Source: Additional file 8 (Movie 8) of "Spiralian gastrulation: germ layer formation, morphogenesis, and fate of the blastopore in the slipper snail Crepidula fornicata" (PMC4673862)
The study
The authors inject lineage tracers into single identified cells of live Crepidula fornicata embryos and film gastrulation, to learn how cells around the blastopore (the site where inner germ layers are internalised) behave and which tissues they form.

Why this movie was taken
It follows one clone, the descendants of 3b, a third-quartet micromere. The whole embryo expresses utrophin-GFP (green), which binds F-actin and outlines cells; 3b was injected with the dye diI (red; may look orange or yellow where it overlaps green), so red marks its descendants. The embryo is otherwise untreated. Single panel, ventral view, spinning disk confocal, probably a projection of a z-stack; anterior is probably up, as in the paper's other figures. The 3b clone belongs to the embryo's right side, which is image left in that orientation. The embryo is at roughly 120-140 h after fertilisation at about 20 °C (the paper's staging is not exact). Frame interval is not given for this movie (5-10 min is typical in the study). No clock or scale bar is printed.

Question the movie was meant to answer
How do the descendants of 3b behave over time, in shape, position and contact with neighbouring cells?

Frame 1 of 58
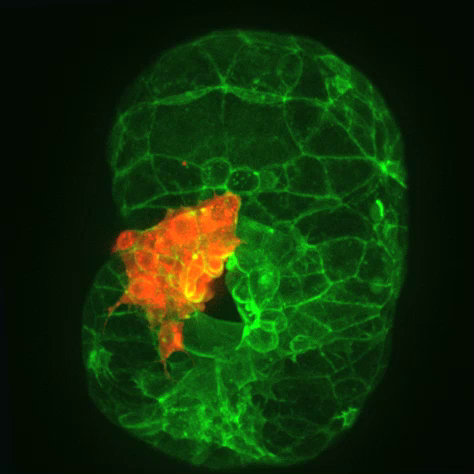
This *Crepidula* embryo is gastrulating: surface ectoderm encloses the yolky interior while cells around the blastopore bring inner germ layers inside. Utrophin-GFP reports F-actin, mostly cortical, and so outlines large, flat epithelial cells over the head region and smaller, crowded cells near the dark opening, probably the blastopore.

DiI marks the descendants of 3b on the embryo's right. In this species, 3a and 3b are known to contribute ectomesoderm, mesoderm of ectodermal-lineage origin, through an epithelial-to-mesenchymal transition: cells loosen epithelial contacts, move beneath the surface and crawl. The movie tests how one such clone divides its members between staying together and dispersing.

The clone is already multicellular and seems to hold both kinds of cell. Most form a compact group bordering the opening, where several rounded or elongated cells have F-actin-rich outlines, suggesting a cohesive lip under cortical tension. At the outer and posterior margins, cells taper into thin processes; one posterior cell is joined to the group only by a narrow region and extends fine protrusions over or under unlabelled neighbours. These shapes suggest that mesenchymal behaviour has begun, but one projected frame cannot establish movement or depth.

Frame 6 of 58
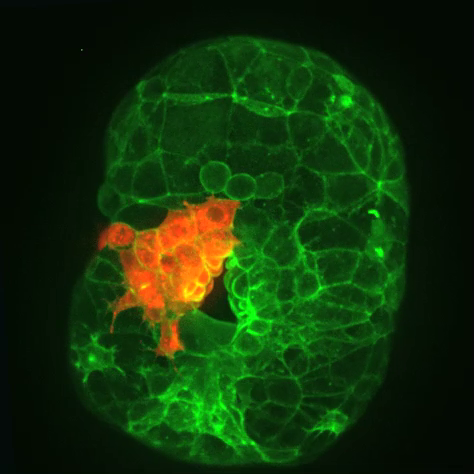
The 3b clone keeps its cohesive group beside the blastopore while its margin cells remodel their protrusions, so it has not dispersed yet. The rounded, F-actin-outlined cells at the lip hold their place. The posterior cell stays attached, but its connection becomes a clearer stalk and its far end changes from a tapered tip to a broader foot with several short processes. That fits a cell exploring or gripping its substrate while still adhering to its siblings; its body advances little, so migration is not established.

Utrophin-GFP also shows an unlabelled cell on the right posterior flank opening from a compact form into a star with radiating protrusions, so this motile-looking behaviour is not confined to 3b descendants. Its lineage and depth are unknown.

Across the opening, unlabelled cells change their outlines and one curved border gains F-actin, probably through altered contacts or tension, although a slight embryo tilt could contribute.

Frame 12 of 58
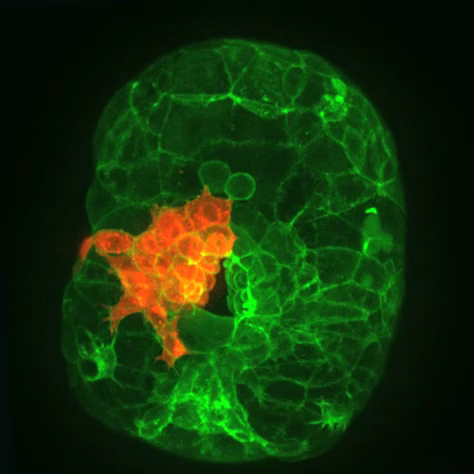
The 3b clone is stretching its margins while its lip stays cohesive, so its cells are pulling into different shapes without separating. Behind the posterior cell, a second 3b cell with its own dark nucleus now draws out of the group as a tapered bridge, so the arm is probably a chain of two cells. The foot of the posterior cell keeps reshaping its short processes but advances little, and the follower probably supplies much of the added length. A lateral cell also changes from round to oval, and a broad arm on that flank spreads fresh processes. Another 3b cell comes into view at the embryo's edge, so slight rolling may add to the stretch.

At the lip, one large rounded cell is replaced within a frame by two stacked, F-actin-outlined profiles of similar size, so it has probably divided without leaving the lip. Across the opening, an unlabelled cell rounds and splits in two, leaving an F-actin-rich border.

The unlabelled star-shaped cell loses its radial symmetry, its body shifting slightly toward the midline and its cortex curving around a dark space. This fits polarised crawling, though net migration is unproven. The F-actin-rich curved border noted earlier has broken up, suggesting transient tension or contact there.

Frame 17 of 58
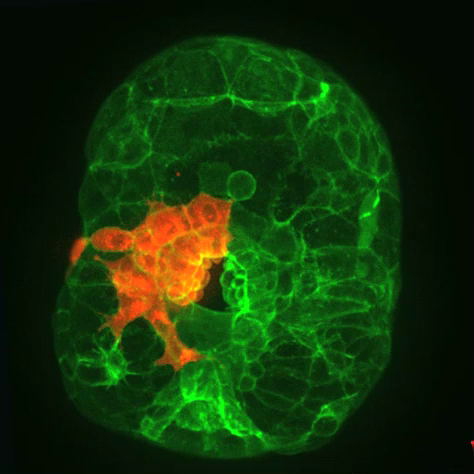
The 3b clone's posterior margin is becoming more directional, with protrusions growing toward particular neighbours while the cell bodies stay joined to the group. The posterior cell's foot broadens and sends a tapered, DiI-filled process toward the F-actin-rich midline cells, along the path where only a fine process lay before. Actin-driven extension stabilised by adhesion would explain this, as a first step in crawling, but the second cell behind it still ties it to the group.

On the flank, a 3b arm and the unlabelled star-shaped cell extend processes that meet in projection, with utrophin-GFP bright at the junction; true contact needs depth. The star cell has shifted toward the clone although the nearby embryo margin bulged outward, which strengthens the case for crawling. A spiky cell on the opposite posterior flank loses its spikes, so protrusive phases may be transient.

At the lip, a rounded anterior cell loses its outline, by division, flattening or sinking. The small, bulging 3b cells remain cohesive, without clear blastopore closure.

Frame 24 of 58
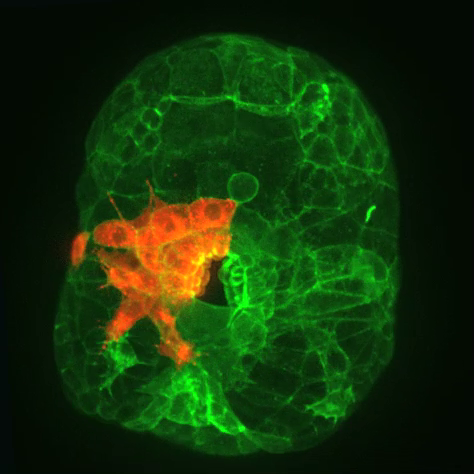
The 3b clone is now protrusive on its anterior side as well as its posterior side, while its cells still hold together. Two long, DiI-filled processes, probably filopodia, grow headward from the anterior margin over or under unlabelled cells, without cell bodies following.

On the flank, the 3b arm thickens and the star-shaped cell closes in, replacing its radial spikes with an F-actin-rich front against the arm and a trailing tail. That polarity strengthens the case for crawling and for real contact, though depth remains unresolved.

The posterior cell's midline process thins to a beaded strand and largely withdraws as the foot compacts, so the extension I read as a first step in crawling was probably a probe that did not hold. The opposite posterior cell grows spikes again, supporting alternating protrusive and quiet phases.

At the lip's anterior corner, a 3b cell rounds up and then loses its outline, consistent with division, but daughters are not clearly resolved. The blastopore stays open.

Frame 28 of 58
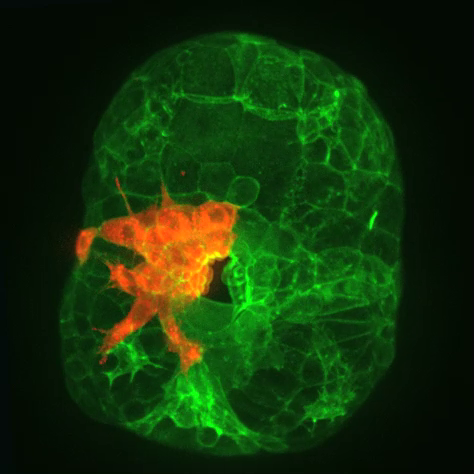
The 3b clone keeps extending along its posterior margin, and its arms now behave differently on meeting neighbours. The flank arm narrows and lengthens past the star-shaped cell, ending in thin terminal processes. Meanwhile, the star cell comes to lie beside the arm and spreads F-actin-rich spikes toward the midline and tail. If they truly touch, contact stops neither cell; the star cell is probably repolarising, so the front I described earlier was transient.

The posterior cell's foot again tapers toward the midline, now meeting the narrowed tip of the F-actin-rich cells in projection, which suggests adhesion or a shared substrate. In the second cell, the one forming the stalk, the most DiI-rich cytoplasm shifts from the clone-facing end to the end beside the foot. That cell is probably repolarising tailward, though nothing detaches.

Laterally, a broad, thin sheet of one 3b cell shrinks, opening a gap to its siblings, while an anterior cell draws out to a point that appears to meet the outermost 3b cell. Anterior processes persist without their cell bodies following, and the F-actin-rich lip remains cohesive around an open but narrower blastopore.

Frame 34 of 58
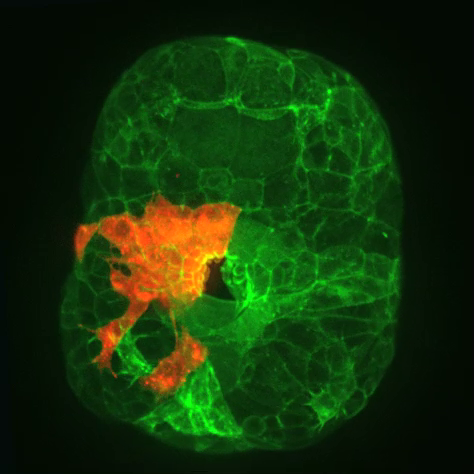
One posterior 3b cell is now truly crawling away from the clone, the clearest mesenchymal behaviour so far. It is probably the second cell of the posterior chain, overtaking the first. A lobe swells from the flank-facing side of its stalk, and its nucleus and DiI-rich cytoplasm then slip past the leading cell, moving tailward and laterally by about one cell length. The broad stalk empties into a thin thread. F-actin-driven protrusion at the front with contraction behind probably moves the cell body, leaving the thread as a retraction fibre. The thread still reaches the clone, so separation is incomplete. The former leader stays at the tip of the F-actin-rich midline cells, as if anchored there, and the two siblings remain pressed together.

The star-shaped cell stretches into an F-actin-rich strap between the flank arm and this migrating cell, suggesting adhesion to both, if they share a depth. The arm's base narrows while its distal end swells and branches, perhaps preparing to follow.

Anteriorly, the long processes withdraw or merge into a broader, ruffled margin, so they acted as probes. Just beyond them, the last of three rounded unlabelled cells flattens into a polygon, as its neighbours did earlier, apparently joining the surface epithelium. The lip remains cohesive and the blastopore open.

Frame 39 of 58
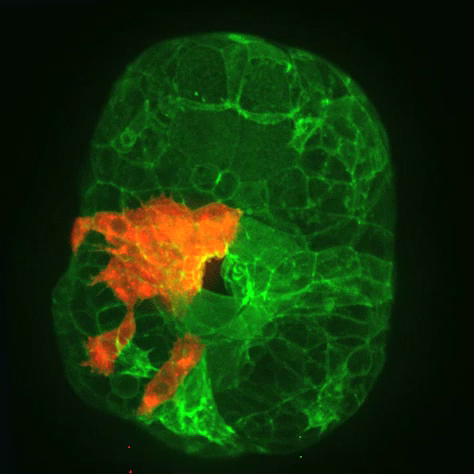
Two posterior 3b cells have now left the clone together: the thread to their siblings shortens, thickens and disappears, so the pair stands alone, at least in projection. The thread was probably reeled in as a trailing process, although a very fine link could be too dim to see. The pair first looks like a dumbbell with two separate DiI-rich centres, then smooths into a spindle as the front cell advances tailward along the edge of the F-actin-rich midline cells, which may guide it. Its sibling stays at their tip and trails behind it, so leaving the group does not at once mean crawling alone.

The flank arm is probably following the same route to release, its bulk gathering distally while its base thins to a narrow neck. The star-shaped cell lets go of the migrating cell and compacts beside the arm.

Just anterior to the clone, an unlabelled cell rounds up and divides, leaving two daughters with an F-actin-rich border between them. The lip stays cohesive and the blastopore open.

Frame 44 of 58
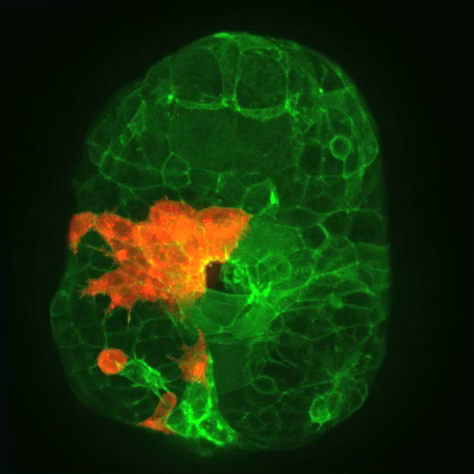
Two more mesenchymal separations occur here, so dispersal from the 3b clone is now well under way. The flank arm's neck thins to a thread and parts near the distal cell. The remnant stays attached to the clone and shortens, as a retraction fibre recoiling or being reabsorbed would. The freed cell quickly loses its spikes and rounds into a sphere. It may be entering mitosis or simply relaxing after losing its anchorage; no division is seen yet.

The posterior spindle narrows at its waist and its two cells move apart. One crawls tailward along the flank, while the other, at the tip of the midline cells, sends a spiky process headward. Neither rounded beforehand, so these are siblings that left the clone together and are now separating, rather than the products of a fresh division.

The star-shaped cell stretches again between the rounded cell and the tailward one, so its earlier release was temporary. The blastopore lip remains cohesive, and the opening stays open although lip cells from the opposite side now fill part of it.

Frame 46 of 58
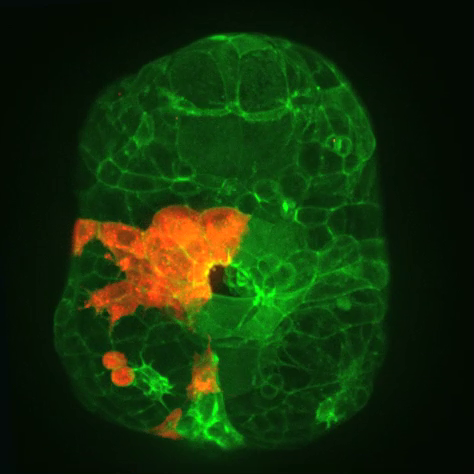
The freed 3b cell was rounding for mitosis: the sphere first becomes slightly angular, then resolves into two smaller, touching spheres of similar size. Rounding and loss of spikes therefore reflect cortical remodelling for division rather than just lost anchorage, so this mesenchymal cell paused its crawling to divide after leaving the clone. The daughters have not yet respread.

Unlabelled head cells divide at about the same time. A round cell on the left side of the head splits into a pair, a polygonal cell anterior to the clone gives two profiles with an F-actin-rich border, as expected of new daughter contacts, and a rounded cell beside the clone's anterior corner also splits. The clone's anterior cells lose their ruffles and bulge into smooth domes, perhaps approaching mitosis.

The midline 3b cell shifts its bulk tailward along the F-actin-rich midline cells and its headward process thins to a trailing strand, so that process is not pulling the cell forward. The star-shaped cell shortens, largely losing its link to the tailward cell, which now shows less of itself, probably moving around the embryo's edge. The blastopore stays open.

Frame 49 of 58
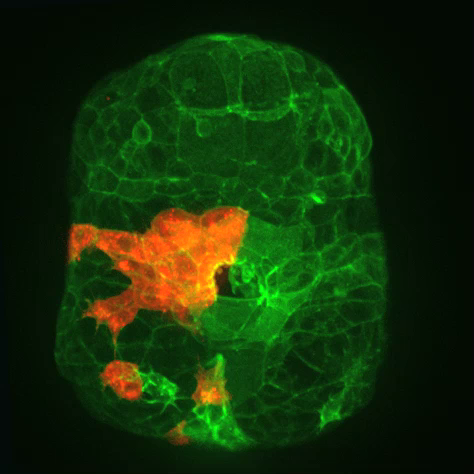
The two daughters of the freed 3b cell leave mitosis and start to respread. They first flatten against each other with an F-actin-rich border between them, then broaden and regrow short spikes at their outer edges. The mitotic pause was therefore brief, and cortical softening with renewed adhesion probably lets protrusion restart. They have not yet separated or travelled. The star-shaped cell stays pressed against them. The clone's flank remnant shows two nuclei with a border between them, so it is probably two cells; it lengthens a thin process until it nearly meets the daughters. This looks more like a fresh probe than recoil, though contact is unproven.

The midline 3b cell thins and withdraws its headward process, gathers its bulk further tailward and regrows side spikes, so its alignment along the midline cells does not produce headward crawling here. The tailward cell shows still less of itself as it rounds the posterior edge; its small sideways shift mostly follows a tilt of the embryo.

Across the head, several rounded cells flatten back into polygons, as after division. The clone's anterior domes persist without dividing, leaving my mitosis suggestion unsupported. The blastopore stays open.

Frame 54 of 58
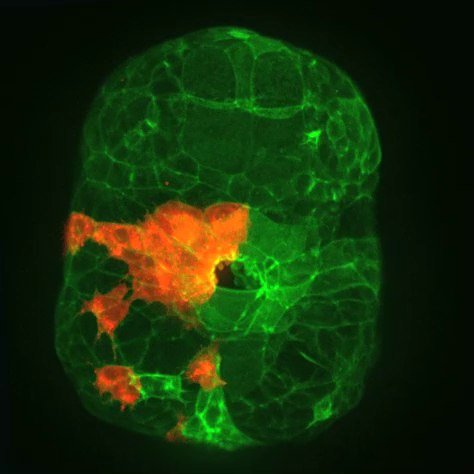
The 3b clone is losing two more cells to its mesenchymal stream: the flank remnant, still showing two nuclei, becomes a triangular, spiky pair as its broad base opens into gaps and shrinks to a narrow bridge. This stepwise loss of adhesion resembles the earlier departures, though the bridge still holds, and leaving as a pair repeats what the posterior cells did. Its tailward process persists, so it is more stable than a brief probe, but contact with the daughter pair remains unproven.

The midline 3b cell briefly links to the star-shaped cell through a thin process, then lets go and crawls headward along the midline cells by most of a cell length, more than the embryo's own drift. Its polarity has therefore reversed, probably as new protrusions win over the rear.

The two daughters regain spikes but stay together, with the star cell elongating against them. On the right of the head, the rounded cell divides, leaving an F-actin-rich border; rounding and apparent division also occur on the left. The blastopore stays open.

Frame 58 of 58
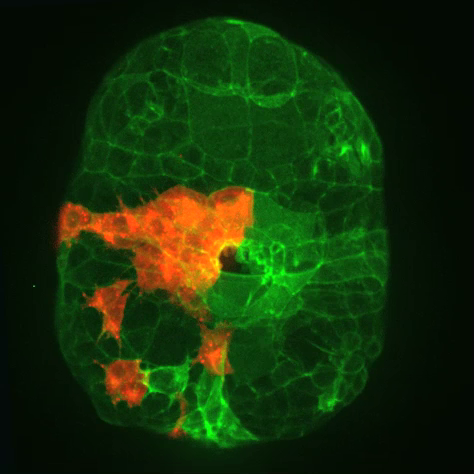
The 3b clone is close to releasing its flank pair: the bridge thins to fine strands and by the end is barely traceable, while the triangular body narrows slightly, keeping its spikes and both nuclei. Adhesion is probably failing piecemeal, as in earlier departures, though complete detachment is unproven.

The midline 3b cell keeps crawling headward behind a broad, spiky front, although a late headward shift of the whole embryo adds to its apparent movement. A dim 3b cell at the clone's posterior margin extends tailward until the two nearly touch. Separated siblings can therefore approach one another again. The tailward cell reaches headward with a slender process beside the midline cells, while the daughters stay together and the star-shaped cell, still against them, grows spikes headward.

New filopodia rise from the clone's anterior margin without cell bodies following. Head outlines shift partly because the embryo tilts. The lip remains cohesive around an open but much narrowed blastopore, so over the movie this one clone combines epithelial cohesion at the lip with protrusion, crawling and division at its dispersing edge.

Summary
In this gastrulating *Crepidula* embryo, the 3b clone performs two tasks at once: its inner cells stay joined as a lip of the blastopore, while its outer cells loosen, crawl and disperse as mesenchyme. F-actin, reported by utrophin-GFP, outlines the lip cells and fills the spikes of unlabelled motile cells. No clock is printed; at the study's typical 5-10 min interval, 58 frames would span roughly 5-10 h.

In frames 1-28 the clone stretches and probes with filopodia and arms, a lip cell probably divides, and a second cell joins the posterior cell to form a chain, but nothing detaches. By frame 34 this second cell has probably slipped past the first and moved tailward, leaving a thin thread that disappears by frame 39. By frame 44 the two siblings have parted, and the flank arm has released a cell, which divides by frame 46 and starts to respread by frame 49. In frames 54-58 a flank pair nearly separates, while a midline cell crawls headward. The blastopore narrows to well under half its early projected area but stays open.

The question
The movie answers the question clearly for shape and projected position, but only partly for contact. Posterior and flank descendants of 3b change from tapered members of a group to separate, spiky cells, leaving singly or in pairs (frames 1, 17, 34, 39, 44 and 58). Anterior cells extend filopodia and bulge but do not leave, and lip cells remain cohesive throughout. Separated cells meet siblings, a star-shaped unlabelled cell and the F-actin-rich midline cells repeatedly (frames 34, 44, 49-58). Projection cannot prove that these cells touch or lie beneath the ectoderm. Final fate is not shown, so ectomesoderm identity rests on other work.

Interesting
1. A detached 3b cell rounds, divides and regrows spikes (frames 44-49). Dispersing mesenchyme may therefore enlarge its population as it spreads. In mouse and chick skin, newly divided mesenchymal cells do much of their dispersing (PMC10553821); here the daughters stay together to the end. I am confident of the division, but one case sets no rule. Nuclear labelling with lineage tracking would show how often it happens.

2. The unlabelled star-shaped cell repeatedly links to, releases and rejoins 3b cells (frames 34-58), and a similar spiky cell lies on the opposite flank. Paired 4d-derived presumptive germ cells in this species crawl with long filopodia during gastrulation (PMC3724503), so they are one candidate. The association is moderately certain, its identity and function speculative. Labelling 4d and other micromeres would trace its origin, single z-slices would check contact, and laser ablation would test its role.

3. One 3b cell waits at the tip of the midline cells while its sibling overtakes it, then moves tailward (frames 44-49) and back headward (frames 51-57). The midline cells may serve as a track, with direction set by changing cell polarity. The reversal is larger than the embryo's drift and so likely real; guidance is uncertain. Ablating the midline cells while tracking nuclei in 3D would test this.

